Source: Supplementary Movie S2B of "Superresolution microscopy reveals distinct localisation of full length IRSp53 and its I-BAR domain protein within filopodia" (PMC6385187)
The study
The authors use 3D-SIM and dSTORM to map where the membrane-deforming protein IRSp53, its I-BAR domain and F-actin lie in the thin protrusions of cultured mouse neuroblastoma N1E-115 cells.

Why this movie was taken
It shows raw camera data behind a two-colour dSTORM experiment, in which images are reconstructed from the positions of single dye molecules. The cell is fixed and expresses HA-IRSp53. Only one channel is shown, in greyscale: endogenous F-actin stained with Alexa 568 phalloidin. HA-IRSp53, stained with anti-HA Alexa 647, is in a companion movie. Imaging used a TIRF microscope, 100 mM MEA buffer at pH 8.0, 20 ms exposures and very weak 405 nm light to bring molecules back to the bright state. Full recordings were 10,000-20,000 frames; this is a cropped region of interest. No clock or scale bar is visible, and the playback interval is not stated.

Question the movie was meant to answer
How does the Alexa 568 signal on actin behave from frame to frame, and can separate single-molecule events be distinguished, and where?

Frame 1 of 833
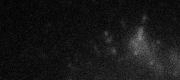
The actin cytoskeleton of this fixed N1E-115 cell is locked in place, so any flicker to come should report the dye's behaviour, not filament growth. In living cells, filopodia are pushed out by bundled actin filaments that elongate at their tips. IRSp53 is known to couple the two sides of this process: its I-BAR domain binds and curves the plasma membrane, while its SH3 domain recruits actin regulators such as Ena/VASP proteins and Eps8. Here phalloidin, which binds along filaments and not to monomers, carries Alexa 568 onto F-actin. The thiol MEA helps hold excited dyes in a dark state, and weak 405 nm light returns a few, ideally one per diffraction-limited spot at a time. The movie tests whether that separation is achieved.

At the start, it is achieved only in places. A wedge of F-actin, probably cell edge or the base of a protrusion, glows as a continuous haze and narrows to a point, with a separate spot just beyond it; there, too many dyes probably emit together, with some out-of-focus light. Away from the wedge, a few discrete spots stand alone, perhaps on thin protrusions with sparse actin. One frame cannot show whether each is a single molecule; abrupt switching on and off would support that.

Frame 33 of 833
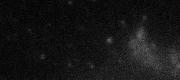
Individual phalloidin-bound dyes are now probably switching independently outside the wedge, as the first note hoped. Well away from it, one compact emitter flares at frame 9, weakens by 13 and is dark at 15. Nearer the flank, two neighbours are lit at 19, and only one is still bright at 23. Fixed positions with changing brightness argue against moving filaments.

The brightest lasting spot, beside the wedge, builds up to frames 11-13, drops nearly to background at 15 and is fully back at 17, then stays on more weakly to 33. Many overlapping dyes would rarely go dark together, so one dye or very few is likely. Its long on-time is plausible for Alexa 568, which spent more time on than Alexa 647 in one glycerol-containing MEA buffer (PMC7426933).

A faint thread joins the wedge's narrow end to the spot beyond it and stays lit, as expected of dyes along an actin bundle, perhaps a filopodium. The wedge itself remains a haze, slightly dimmer, probably because its dense F-actin still holds too many emitting dyes to separate.

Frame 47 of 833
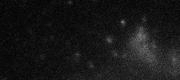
The brightest isolated spot again behaves like one dye, or very few, rather than a crowd: it drops almost to background around frame 37, is partly back by 39-41 and strong again by 43-45, at the same site. A brief off-state in one dye and two dyes taking turns look alike here.

Nearer the wedge tip, a site that had stayed faint turns bright by frame 45 and remains so at 47, probably because another Alexa 568 left its dark state. Farther from the wedge, one spot shows at frame 45 only, and two seen at frame 33 are gone or very faint. The thread beyond the narrow end weakens meanwhile, so its dyes are probably going dark just as those next door switch on. This lack of synchrony argues against a shared change in illumination or focus.

The wedge's haze persists, its texture shifting without resolving into separate blinks; dense F-actin there probably still keeps too many dyes emitting at once.

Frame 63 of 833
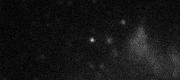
A dye probably left its dark state about midway between the wedge and the sparse outer region. Its site is dark through frame 53, faint at 55, brighter at 57-59 and then the brightest, most compact spot at 61 and 63. This fits one Alexa 568 or very few, though a single dye should switch on in one step, so the staged rise suggests a second dye joining, part-exposure switching or smoothing by video compression. Labelled phalloidin landing from solution could look similar.

Its neighbour, the earlier brightest spot, fades at 49 and 53, recovers at 55-57 and weakens again, never quite vanishing. It is also broader, so a few closely spaced dyes remain possible.

The site near the wedge tip stays on throughout, dimming modestly, while the thread and spot beyond the wedge's narrow end sink nearly to background by 53. In a fixed cell that means their dyes went dark or bleached, not that the bundle withdrew. Such different on-times support independent switching on immobile actin. The wedge remains an unresolved haze, its lower flank perhaps dimmer.

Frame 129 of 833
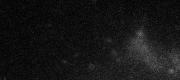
More isolated dyes have gone dark than have lit up, probably because Alexa 568 is entering thiol-stabilised dark states or bleaching faster than the weak 405 nm light restores it; by 113-129 the outer region is almost silent. The compact emitter midway out is still brilliant at frame 73 and entirely gone at 75 and afterwards. Such an abrupt loss fits one dye, or the last of very few, switching off. The site near the wedge tip behaves differently, weakening at 77 and going dark by 79, while the broad spot between them stays lit, so lost focus or illumination is unlikely.

That broad spot has a faint companion at 85, is compact at 96 and 107, then fades after about 113, supporting a few closely spaced dyes taking turns on immobile actin. Elsewhere events are brief: one outer site peaks at 91-93, dark at 89 and weak by 95.

The wedge's dense F-actin looks somewhat dimmer. By 129 a spot stands out within the haze deeper in, and a brighter patch near the narrow end, perhaps the first events becoming separable there as fewer dyes emit.

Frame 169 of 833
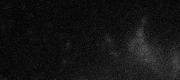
Single Alexa 568 dyes are now producing some of the clearest separate events since the lull, in brief bursts. Two spots, one beyond the wedge's flank and one beside its narrow end, appear at frame 157; both are absent at 155, and the second is gone by 159, the first by 161. Their isolation and short on-times fit single dyes, on sparse actin or perhaps labelled phalloidin stuck briefly elsewhere; the first is broad, so it may lie somewhat out of focus. A site midway out is brightest at 161-163 and weak again by 169, while a dim outer one lasts from 157 to 169, so on-times still differ between sites.

The thread beyond the wedge's narrow end brightens again, clearest at 161-169 but only about half as strong as at the start. Because the cell is fixed, this is not growth; some dyes along the same actin bundle have probably switched back on, which supports a lasting structure, perhaps a filopodium.

The spot deep in the wedge is gone by 136, consistent with a brief event, but the surrounding haze remains unresolved, so the last note's hope of separability there has little further support.

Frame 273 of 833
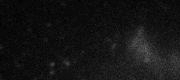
Alexa 568 dyes keep switching independently, and now separate events extend from the sparse outer region to the wedge's base. A compact emitter at the edge of that base is brilliant at frames 201-207 only. Midway out, a faint site jumps in strength at 243, stays the most lasting bright spot to 259 and is dark by 263, as expected of one dye or a close pair switching almost in steps. Nearby, other spots are much briefer, one lit only around 251 and another at 271 alone.

By 273 three neighbouring spots are lit far out. One of them had already flashed at 211-213 and 235 before returning at 255, so a dye there probably reblinks on a fixed support. They may share a patch of actin, though phalloidin stuck to the glass remains possible. Another outer site, lit near 204 and back at 273, behaves similarly.

The thread beyond the wedge tip fades by 187, shows one spot at 201-207, then goes dark: its dyes switched off or bleached, with no sign that the bundle retracted. The long-lived spot nearer the wedge dwindles too. Dense actin in the wedge stays mostly unresolved, despite a flank burst at 235-247 and a small brighter patch lower down from 241.

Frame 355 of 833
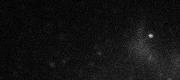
Alexa 568 dyes continue to switch at separate sites, and the three neighbours far out now part ways. One is dark by frame 287, another stays bright through 301 and is then gone, and the third dims but flickers on to 355. Shared actin may hold them, but their dyes switch independently. Midway out, other sites take turns: one is on from 309 to 319 and dark at 321, another lights at 347 alone. A compact burst just beyond the wedge's narrow end at 311 is equally brief.

At 355 an emitter just off the wedge's flank outshines everything else in this interval, with no trace at 353. The abrupt onset fits one dye, perhaps emitting throughout the exposure and close to the glass, though several dyes together or a freshly landed labelled phalloidin are possible; it lies outside the dense actin haze.

Within the wedge, the lower patch is lit at 287 and gone by 300, when a flank spot appears briefly at a site that had already lit near 240. The haze is dimmer by 341-355, probably from dark-state entry or bleaching. Brief events are thus becoming discernible there, somewhat more than the earlier notes suggested, but most of its actin stays unresolved.

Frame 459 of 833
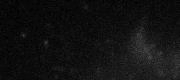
Alexa 568 switching outside the wedge passes through a sparse spell, but some of its strongest events occur here. The brilliant emitter off the flank is already gone at frame 357, so it was a very short burst, as expected of one dye or very few; phalloidin that landed briefly and left is not excluded. Far out, a site flares at 361 alone, and a faint emitter practically beside it shows at 405-419 and again at 445-459, which fits reblinking or neighbouring dyes on a fixed support.

Midway out, a compact emitter switches on at 421, vanishes at 431, peaks at 437, weakens at 441, recovers by 443 and is dark from 453. A complete off-state between strong on-states argues for one dye blinking repeatedly, or very few; the intermediate levels may come from switching within an exposure or a second dye.

On the wedge's flank, a spot flickers from 411 and becomes brilliant at 445, one of the clearest separable events yet within dense actin, while a neighbour just outside lights only at 427-429. Two spots at the base stand out at 441-445 and are dark by 459. The surrounding haze barely dims, suggesting that dark-state entry, bleaching and recovery are now nearly balanced there.

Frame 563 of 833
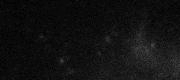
Alexa 568 dyes on actin still switch independently, but their on-times now differ widely. A far-out site, dark at frame 491, jumps to its brightest at 493, then flickers at lower strength and is strong again by 555-563 without moving. Such fluctuation at a fixed site fits one dye blinking faster than the sampling, or several on a small actin patch taking turns. Another outer site flickers from 497, is lost at 543-545 and brightest at 547, consistent with reblinking. Others are far briefer: brilliant spots at 543 and 555 are each seen in a single sampled frame.

On one flank of the wedge, two close neighbours switch separately. The outer one is on at 471-483 and again at 497-499; the inner one is bright at 465 and 481-483, so both shine together at 483 and neither at 485. On the opposite flank, one site lights at 505 and 537 before glowing weakly from 559. Repeated bursts at fixed places favour immobilised label over dyes passing through.

Spots at the base come and go out of step. The haze is somewhat dimmer by 563, so the near balance suggested last time may not have held. Dense actin still remains largely unresolved.

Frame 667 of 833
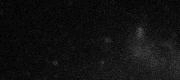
Alexa 568 dyes outside the wedge go through a burst of switching, then an unusually quiet spell. The flickering far-out site flares about fourfold at frames 581-583, is back to its earlier level by 585 and dark from 615. A single dye has a limited emission rate, and the same weaker level precedes and follows the flare, so a second emitter joining briefly is likely, though partial on-times in the weaker exposures are possible. Midway out, one site is bright at 573-585, nearly dark by 593 and faintly back from about 611, while a neighbour already lit peaks at 571 and flickers out after 607. By 633 almost nothing stands out there, yet the wedge's haze persists, so dark states or bleaching explain the lull better than lost illumination.

Within the wedge, a spot on its flank flickers from 563 to 627 and is then lost in the haze, a comparatively long, distinguishable event at a site that had flashed earlier. Toward the narrow end, a patch appears near 650 and is brighter and elongated by 661-667, probably two or more dyes emitting along the same actin bundle. Outer dyes also strengthen again at 665-667, so the label is not exhausted.

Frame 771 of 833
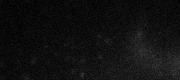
Alexa 568 dyes now emit mostly in brief, sparse events, a few of them strong. Far from the cell, a compact emitter is brilliant at frame 701 and absent at 699 and 703; another flashes at 707 alone, and one midway out at 761 alone. Their isolation and short on-times fit one dye or very few. At 767 a different kind of spot appears far out for one sampled frame, a ring instead of a point. That is the look of an out-of-focus emitter, so it probably lay away from the focal plane, perhaps a labelled phalloidin drifting in solution. Some one-off events elsewhere may therefore not mark actin. By contrast, a dim site midway out stays at the same place through 771, probably a small actin patch whose dyes take turns.

In the wedge, the elongated patch toward the narrow end weakens by 675, as expected if some of its overlapping dyes switched off. A patch low on the flank flickers from about 677 to 733, joined at 719 by a distinct spot nearby. A spot at the base lights repeatedly from 727 to 743. Single events therefore do emerge from dense actin, but over a haze that is still unresolved and somewhat dimmer by 754-771.

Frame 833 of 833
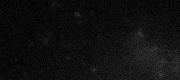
Alexa 568 dyes pass through another quiet spell and then a few switch on again, so some label survives, but activity is far below the start: detectable spots outside the wedge are now less than a tenth as frequent per frame. Progressive bleaching or long-lived dark states therefore probably underlie the repeated lulls. A midway site is clear at frames 779-785 and dark by 815, and the dim long-lived site beside the wedge has also sunk into background. From 792 to 812 only faint sites show outside.

A compact emitter just off the wedge's narrow end is absent at 817, equally bright at 819, 821 and 823, and absent at 825. That on-off step at one level is what a single dye should do, though a brief landing of labelled phalloidin is possible. A spot at the wedge's base lights at 815 and flickers afterwards. By 833 two separate sites are lit farther out, and a patch brightens at the narrow end.

Overall, separable, probably single-molecule events are clearest on sparse label outside the wedge and occasional within it. Its dense F-actin stays a persistent, much weaker haze, probably overlapping emitters plus out-of-focus light, so localisation should be least reliable there.

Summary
In this fixed N1E-115 cell, phalloidin holds Alexa 568 on immobilised F-actin, so changing signal reports dye state, not filament growth. MEA favours long dark states, and weak 405 nm light returns some dyes to emission. At frame 1, dense actin in a tapering wedge, probably cell edge and protrusion base, glowed as a haze, with a thread beyond its tip and sparse spots outside. From the first frames those outer sites switched independently: a compact emitter flared at 9, another midway out shone at 57-73 and was gone at 75, three far-out neighbours lit at 273 diverged afterwards, and a brilliant emitter off the wedge's flank showed at 355 only. The thread was clearest at 1-37, brightened weakly at 161-169 and was mostly dark after 207. Switching waned in lulls and recoveries, with bursts near 270-320 and 540-600, until outer spots were less than a tenth as frequent as at the start. The haze fell to about 40% of its starting level, nearer 30% toward the narrow end, but never fully separated into blinks.

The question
Partly answered. Outside the wedge, Alexa 568 signal appears and disappears at fixed, separate sites, out of step with one another. Brief compact events such as those at 355, 361, 543, 555, 701 and 819-823 are probably single dyes or very few, and several begin and end within neighbouring sampled frames; other sites recur or stay on longer. Inside the wedge, occasional events stand out, on one flank at 411-483, on the other at 505-627 and near the narrow end at 650-667, but over unresolved haze from overlapping emitters and probably out-of-focus light. The companion HA-IRSp53 movie also starts hazy, yet its Alexa 647 background almost vanishes and leaves well-separated blinks. Persistent haze is therefore a property of this dye or this dense target, not of the field. Sampled, compressed frames cannot prove one-step switching or give photon counts, and without a playback interval, on-times cannot be converted to milliseconds.

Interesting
1. Label lies well away from the wedge. The companion HA-IRSp53 movie of the same region shows filopodia radiating there. Of 19 actin sites that lit repeatedly, 13 lie on those filopodia, against about 39% expected by chance, whereas bright sites lit only once to three times do so no more than chance (4 of 11). Recurrent sites probably mark filopodial actin; many one-off events may be stray phalloidin, and the ring-shaped spot at 767 was out of focus. Confidence is moderate, since sites are few. Reconstruct the full recordings, keep only recurrent localisations, and compare cell-free areas.

2. A thread links the wedge tip to the outside. In the companion movie an IRSp53-labelled filopodium lies on the same line and reaches farther out, so the thread is probably its actin bundle, visible when enough dyes emit. Confidence is moderate to high. Check whether summed localisations form a continuous line, and whether IRSp53 lies along its sides or tip.

3. Haze and outer events both decline. Phalloidin leaves actin at about 0.0001 per second (PMC7842966), so even a full 20,000-frame, 400-second recording should lose only a few percent that way; bleaching or long dark states probably dominate. Confidence in the decline is high, in its cause moderate. Vary 405 nm power, which should revive dark but not bleached dyes, compare unilluminated regions, and restain after imaging.

